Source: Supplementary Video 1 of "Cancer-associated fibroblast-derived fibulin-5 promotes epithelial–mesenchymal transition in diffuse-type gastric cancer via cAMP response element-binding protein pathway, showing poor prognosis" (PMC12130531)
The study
The authors grow human diffuse-type gastric cancer cell lines alone or with fibroblasts isolated from patients' tumours or paired normal stomach tissue, and test what the secreted matrix protein fibulin-5 (FBLN5) does to the cancer cells.

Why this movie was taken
It belongs to a set of five live-cell movies used to measure cell migration speed. This one appears to be MKN-45 cells without fibroblasts; the other four add normal-tissue fibroblasts, cancer-associated fibroblasts, or cancer-associated fibroblasts treated with control or FBLN5 siRNA. The MKN-45 line stably expresses GFP. Single panel, grey transmitted-light view (the methods mention digital phase contrast, 20x objective, Operetta CLS). The supplement says migratory cells were visualised by green fluorescence; the multicoloured patches and lines are not explained and are probably software cell outlines and tracks. The methods state imaging every 30 min during a 96 h culture, but the interval between the 31 movie frames is not given. No clock or scale bar.

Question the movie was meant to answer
How do MKN-45 cells move and behave over time when cultured without fibroblasts?

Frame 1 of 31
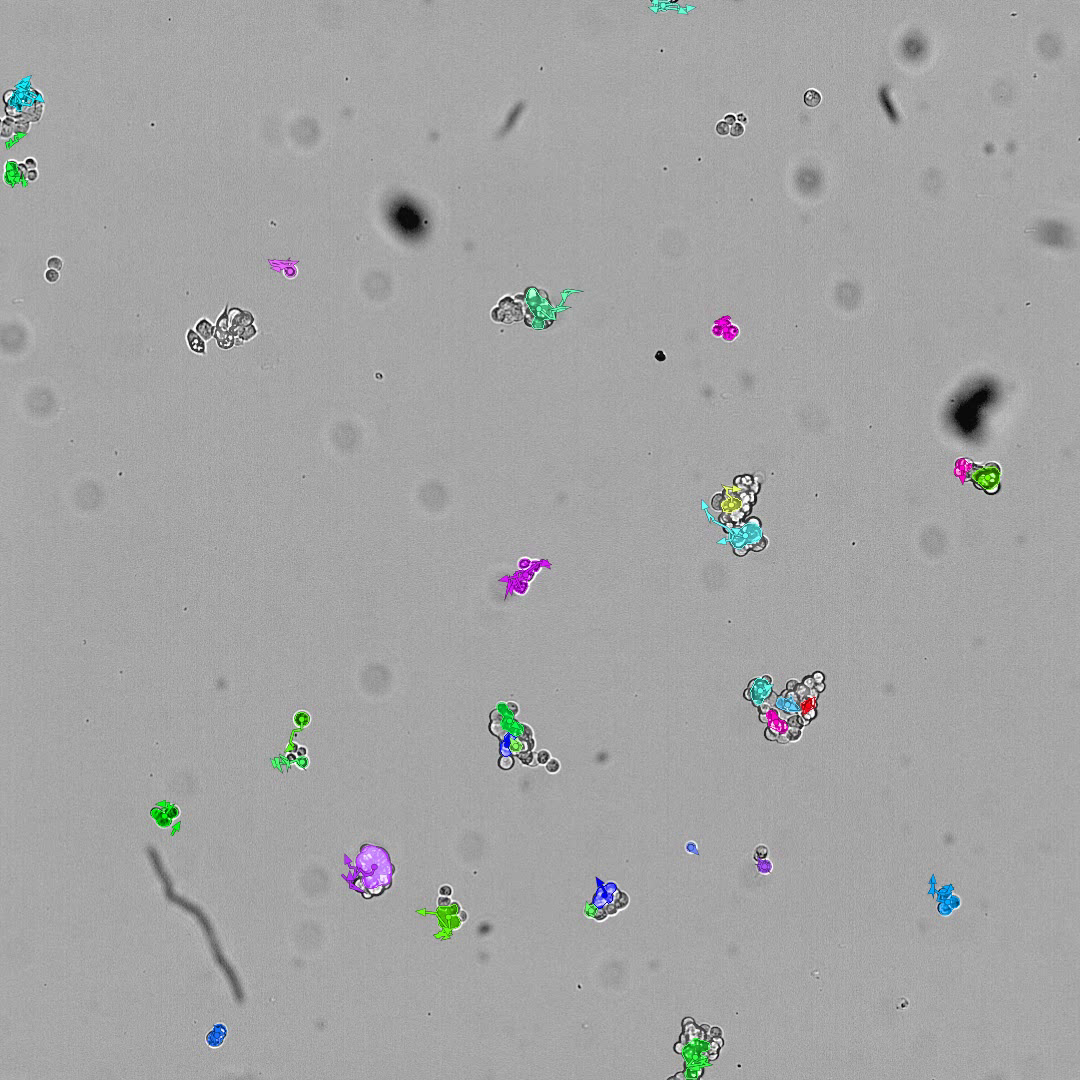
MKN-45 cells come from a poorly differentiated, diffuse-type gastric cancer, and here they are cultured without fibroblasts, so they have only the medium, their own secretions and the dish surface to respond to. Crawling would require integrin grip on a matrix, actin-driven protrusion at the front and myosin-driven retraction at the rear. Fibroblasts can supply matrix and soluble cues that feed this machinery, FBLN5 being the candidate under study, so this movie probably sets the baseline motility.

At the start the cells are sparse and mostly weakly attached. Nearly all are round with bright, refractile edges, as single cells, pairs, short chains and piled-up clumps, and lack broad lamellipodia. This fits the loosely adherent growth known for MKN-45, though recent seeding could also keep cells round. One group looks different: several of its cells are angular or tapered, suggesting that they have gripped the substrate and begun to spread. Cells in the clumps stay pressed together, but whether by junctions, incomplete separation at plating or division in place cannot be told yet.

No movement can be judged from one frame. The tracks already drawn probably summarise later displacement, and some outlines enclose several cells, so measured speeds may partly reflect whole clumps shifting.

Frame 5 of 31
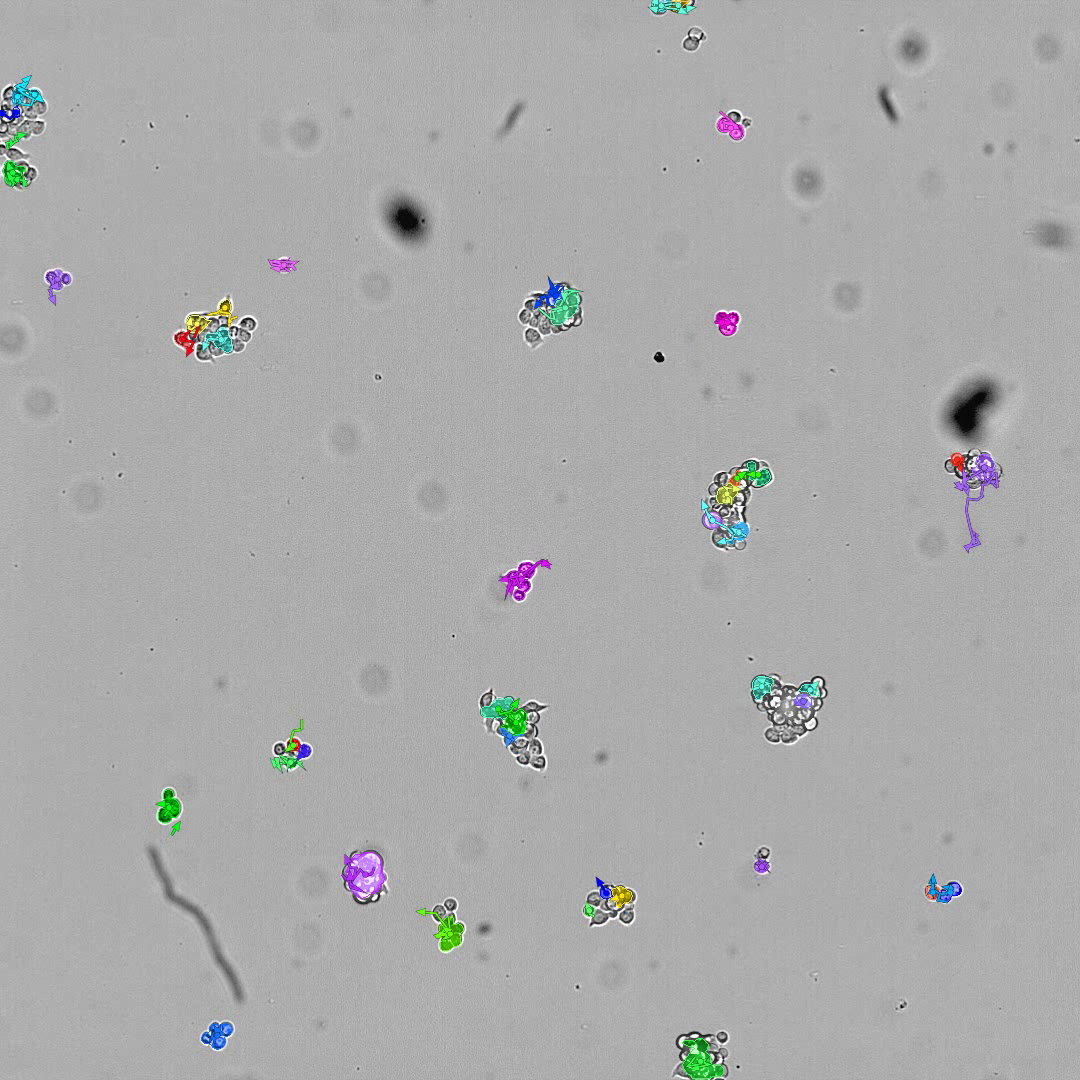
The MKN-45 cells are active, but mostly exchange neighbours and shape within clumps that stay roughly in place. Two adjoining clumps near the top centre have merged into one compact mass, and the V-shaped aggregate has partly filled its gap, as expected if cell-cell adhesion and cortical tension outcompete grip on the dish. At the small cluster toward the lower left, a lone round cell first shifts less than one cell diameter, then becomes two cells side by side, most simply by dividing, and both are against the cluster a frame later. It stays round throughout, so contact may owe as much to drift and cell-cell adhesion as to crawling.

Gripping does occur, but looks short-lived. Pointed cells appear at the edge of the lower central clump, and the group that was angular at the start sends out points at different edges in successive frames instead of holding one. This suggests weak, quickly lost integrin contacts. A few isolated cells vanish between frames, probably through detachment.

The pair at the lower left has become about four cells, most simply by division, so proliferation also enlarges clumps. Software outlines split and fuse within unchanged aggregates, so measured speeds may include relabelling.

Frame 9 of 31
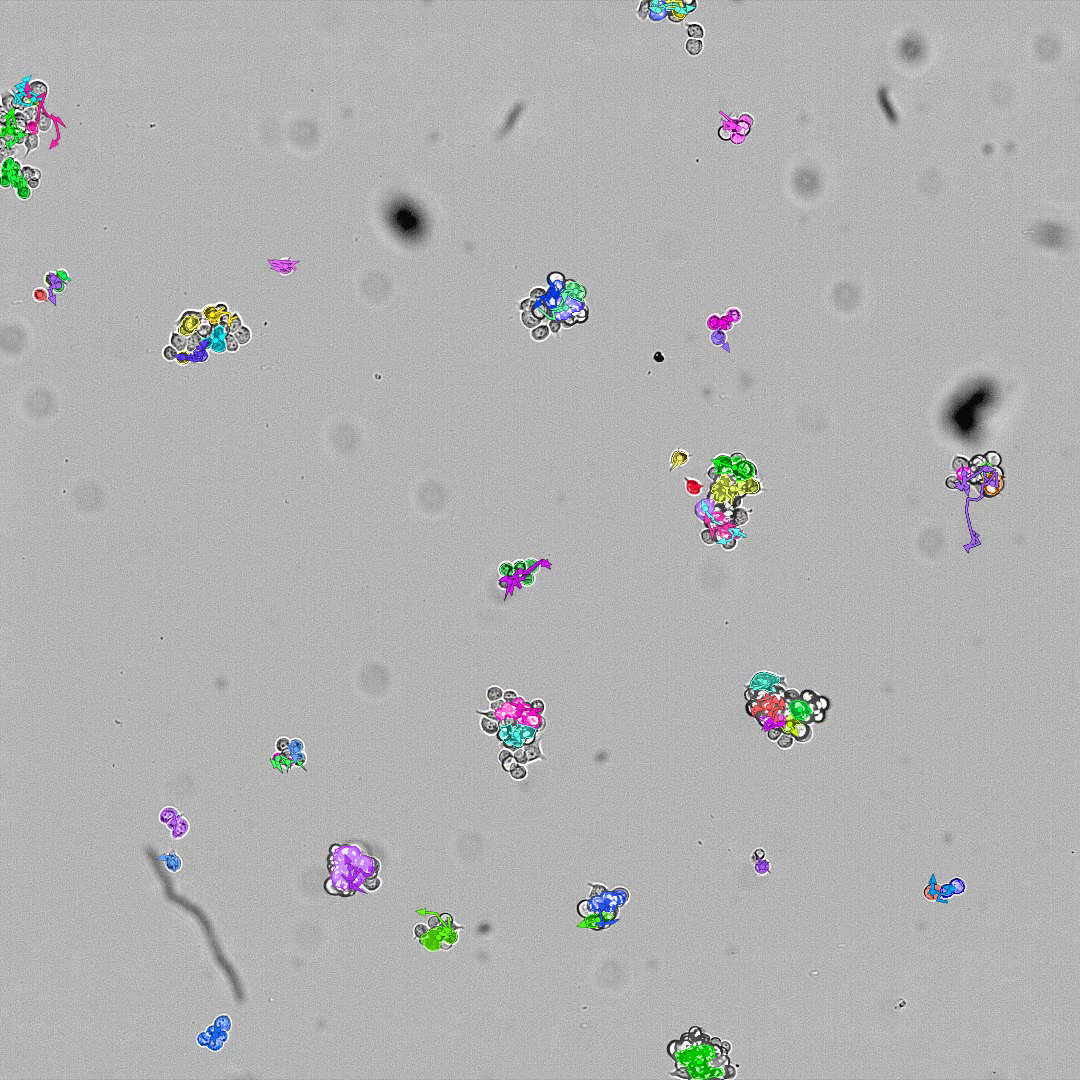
MKN-45 cells can leave their neighbours without fibroblasts, so the earlier picture of movement mostly inside clumps needs widening. At the curved clump right of centre, a tapered cell reaches outward from the edge; one cell then sits free beside the clump, and later two do. The pointed shape before release suggests active crawling, with traction briefly exceeding cell-cell adhesion, although passive shedding could contribute. Both free cells stay close and are mostly round, so escape has not become sustained migration.

Contacts also re-form. The small lower-left group comes apart: its bottom cell tapers and separates, and a frame later the four cells are strung out, the lowest more than two cell diameters from where the tapered one stood. So large a step between two frames suggests loose hold on the dish, by fast crawling or drift. The upper cells then regroup, leaving one apart. A cluster near the bottom centre stretches into a row before pulling compact, and the V-shaped aggregate keeps closing its gap. Edge cells of the lower central clump extend and withdraw points at changing sites, probably through short-lived actin protrusion and weak adhesion, with no lasting direction. Weak, reversible cell-cell adhesion would explain both separation and rejoining.

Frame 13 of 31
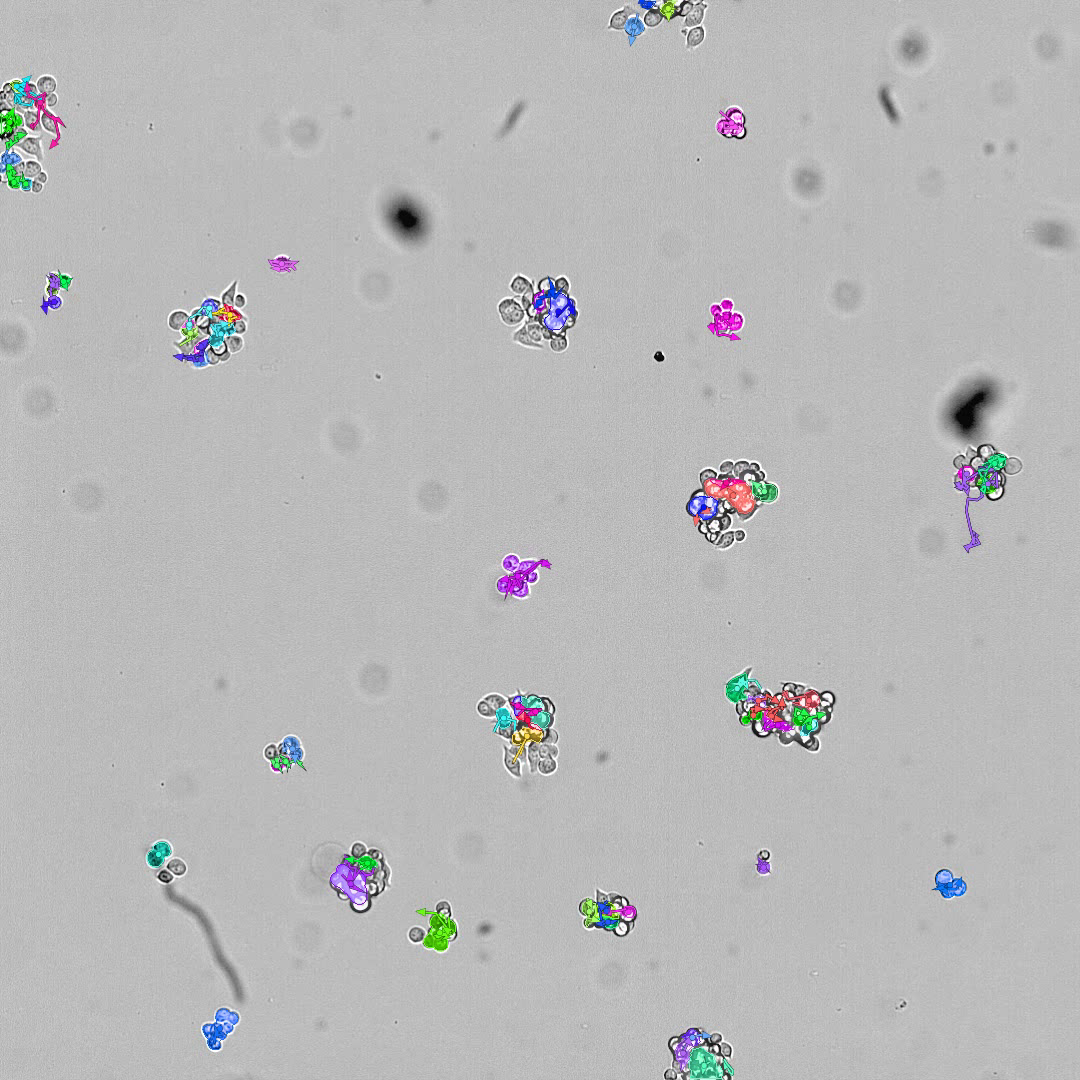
MKN-45 cells are now gripping the dish at the margins of several clumps, while the refractile cells in the middle stay rounded and stacked. Around the upper central clump, the left-edge clump and the bottom of the lower central clump, border cells have become flatter, greyer and angular or pointed. Integrin contacts are probably maturing there, perhaps on matrix the cells secrete themselves or on adsorbed serum proteins. My earlier reading of grip as short-lived was too general: the upper central clump keeps spread cells on its left side over successive frames, and a tapered cell at the corner of the large right-hand clump holds its outward reach without breaking free.

Escape is still not sustained. The two cells beside the curved clump disappear from the gap one after the other. When the first goes, a pointed cell appears on the clump edge facing the gap, so rejoining is likely, though detachment is possible. At the lower left, the scattered cells first pair up and then gather into one group of four. Without fibroblasts, cells protrude and spread, but their neighbours still largely limit net displacement.

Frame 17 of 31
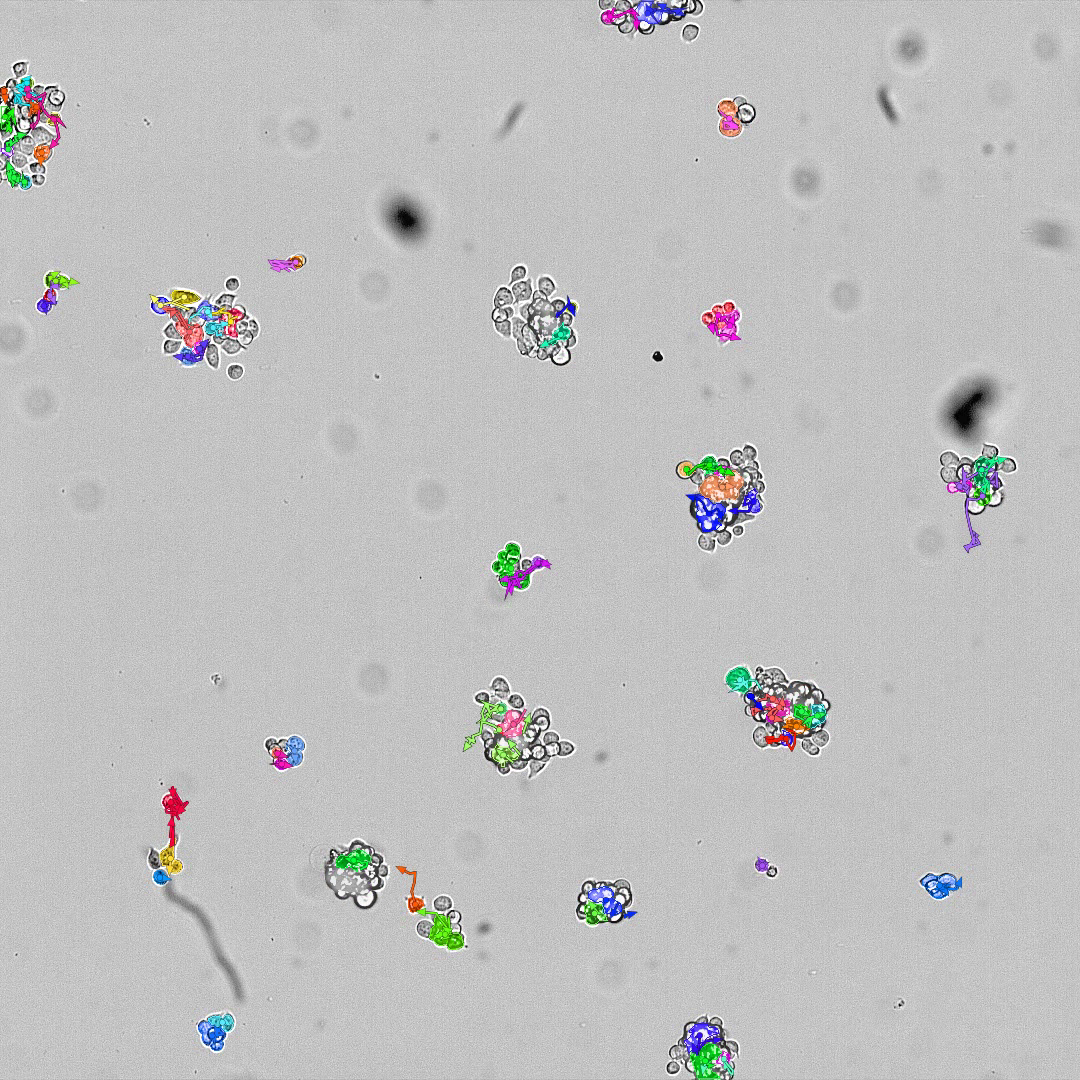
MKN-45 clumps are loosening at their margins: border cells move outward while staying linked to neighbours or close by. In the lower central clump, the spread bottom cells shift sideways and line up as a short chain, and others string out from its top before drawing closer again. In the upper central clump, the gripped left-side cells now form a wider, looser arc. Around the left-hand clump, two rounded cells sit just free of the edge, probably after traction exceeded weak cell-cell adhesion.

The lower-left group separates more fully. Its top cell draws out into a point, and a frame later a cell stands alone above the group, about two cell diameters beyond the pointed cell's earlier place. It is still apart at this frame. Stretching before release fits crawling that tore its last contacts.

Grip still turns over. The tapered cell at the corner of the large right-hand clump has rounded up without leaving. At the small group near the bottom, pointed extensions come and go before a cell appears beside it.

Elsewhere cohesion prevails: the curved clump has filled in and the bottom-centre cluster is compact. Several clumps seem to contain more cells, so division may help push margins outward. Loss occurs too: on top of the large right-hand clump a spiky cell gives way to small dark bodies, probably a dying cell breaking up, though nothing here marks death. Drawn tracks can extend beyond any visible cell, so I do not count them as movement.

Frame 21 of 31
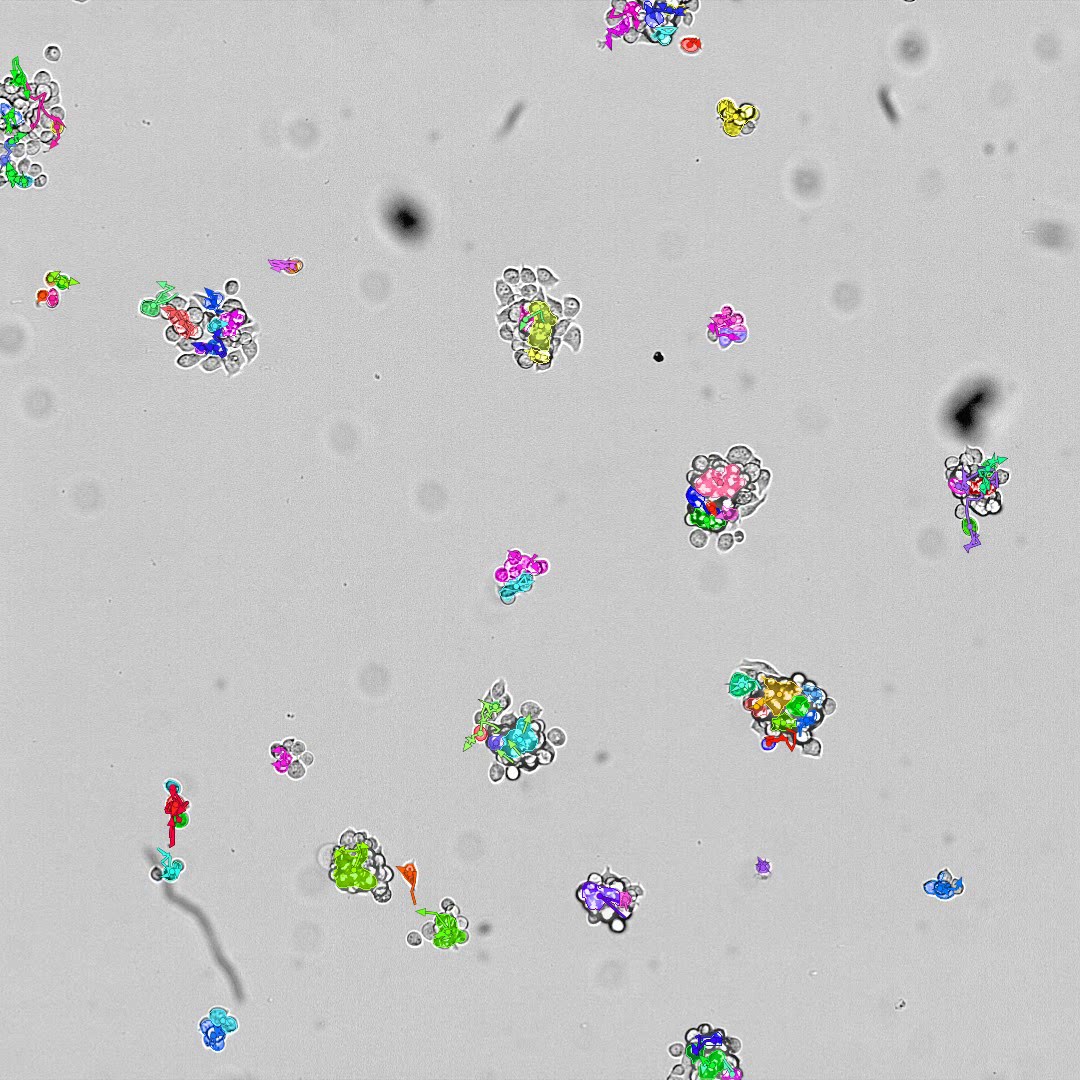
Single MKN-45 cells now make directed progress without fibroblasts, so my earlier view that escape is not sustained was too strict. The cell that appeared beside the small group near the bottom moves toward the compact clump on its left, covering roughly two cell diameters in shortening steps, and turns from round to tapered on the way. At the far-right clump, another cell slides out from the underside and stretches away from its neighbours, moving nearly two diameters in two frames. Smooth paths and elongation favour crawling, with actin protrusion and integrin grip, over drift. One cell heads for a clump and the other leaves one, so travel has no common direction. Both follow tracks drawn before they moved, so at least some tracks include later positions.

The lower-left split also grows: two further cells appear beside the one that left, giving two small groups.

Spreading widens at clump margins. The upper central clump now has flattened, angular cells on both sides of its rounded core, and the curved clump gains thin, spread cells along its right edge. A broad, flat cell appears atop the large right-hand clump.

Grip remains reversible: the lower central clump's chain breaks up and rounds, while a spindle-shaped cell at its top lengthens and then shortens. Maturing adhesion probably lets more border cells pull outward, but most still stay with neighbours.

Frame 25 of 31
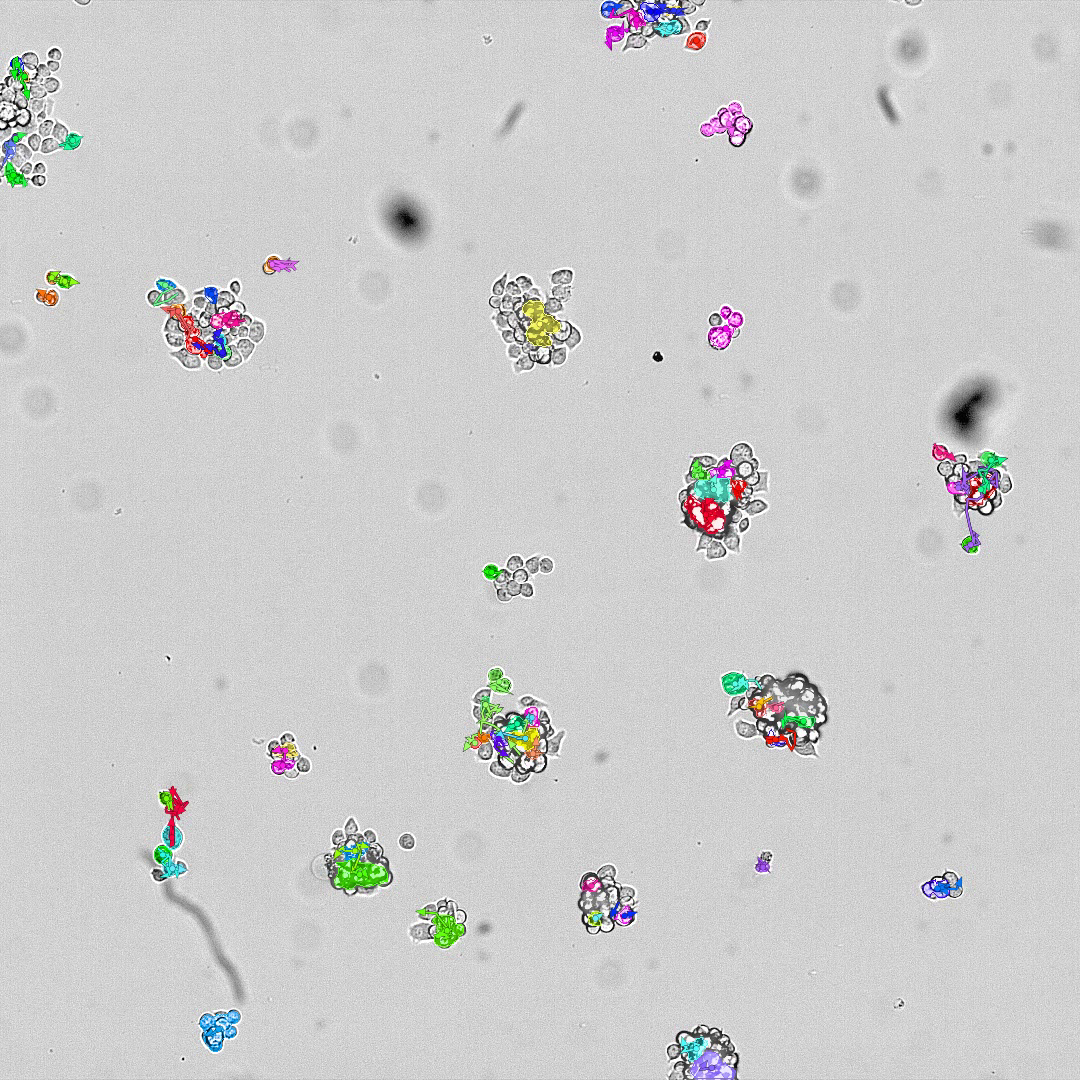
MKN-45 cells are now breaking away from several clumps, often by stretching first, so traction is beating cell-cell adhesion more often without fibroblasts. The cell that slid out below the far-right clump comes fully clear, nearly three cell diameters from where it set out, then stops and rounds just over one diameter from the clump; a tapered cell emerges at the same clump's upper left. Beside the large right-hand clump one cell stands just clear, while a teardrop-shaped cell points outward with its broad end still in contact. Two rounded cells appear just free of the lower central clump, where a tapered cell stood, by division or by separation. Division is clearer beside the left-edge clump, where a free round cell gives two roughly half-sized cells that stay by the margin, so these cells can divide without touching a neighbour.

Leaving is still reversible. The lone crawler near the bottom keeps closing on the compact clump and stretches into a spindle; a frame later a rounded cell sits against the clump's edge, most simply the same one. The round cell then seen free about a diameter further out may be that cell letting go.

Clumps are also splitting into two zones: angular, gripping cells ring the curved clump, whereas the large right-hand clump's broad flat cell retracts and its core rounds into a compact mound, probably under cortical tension.

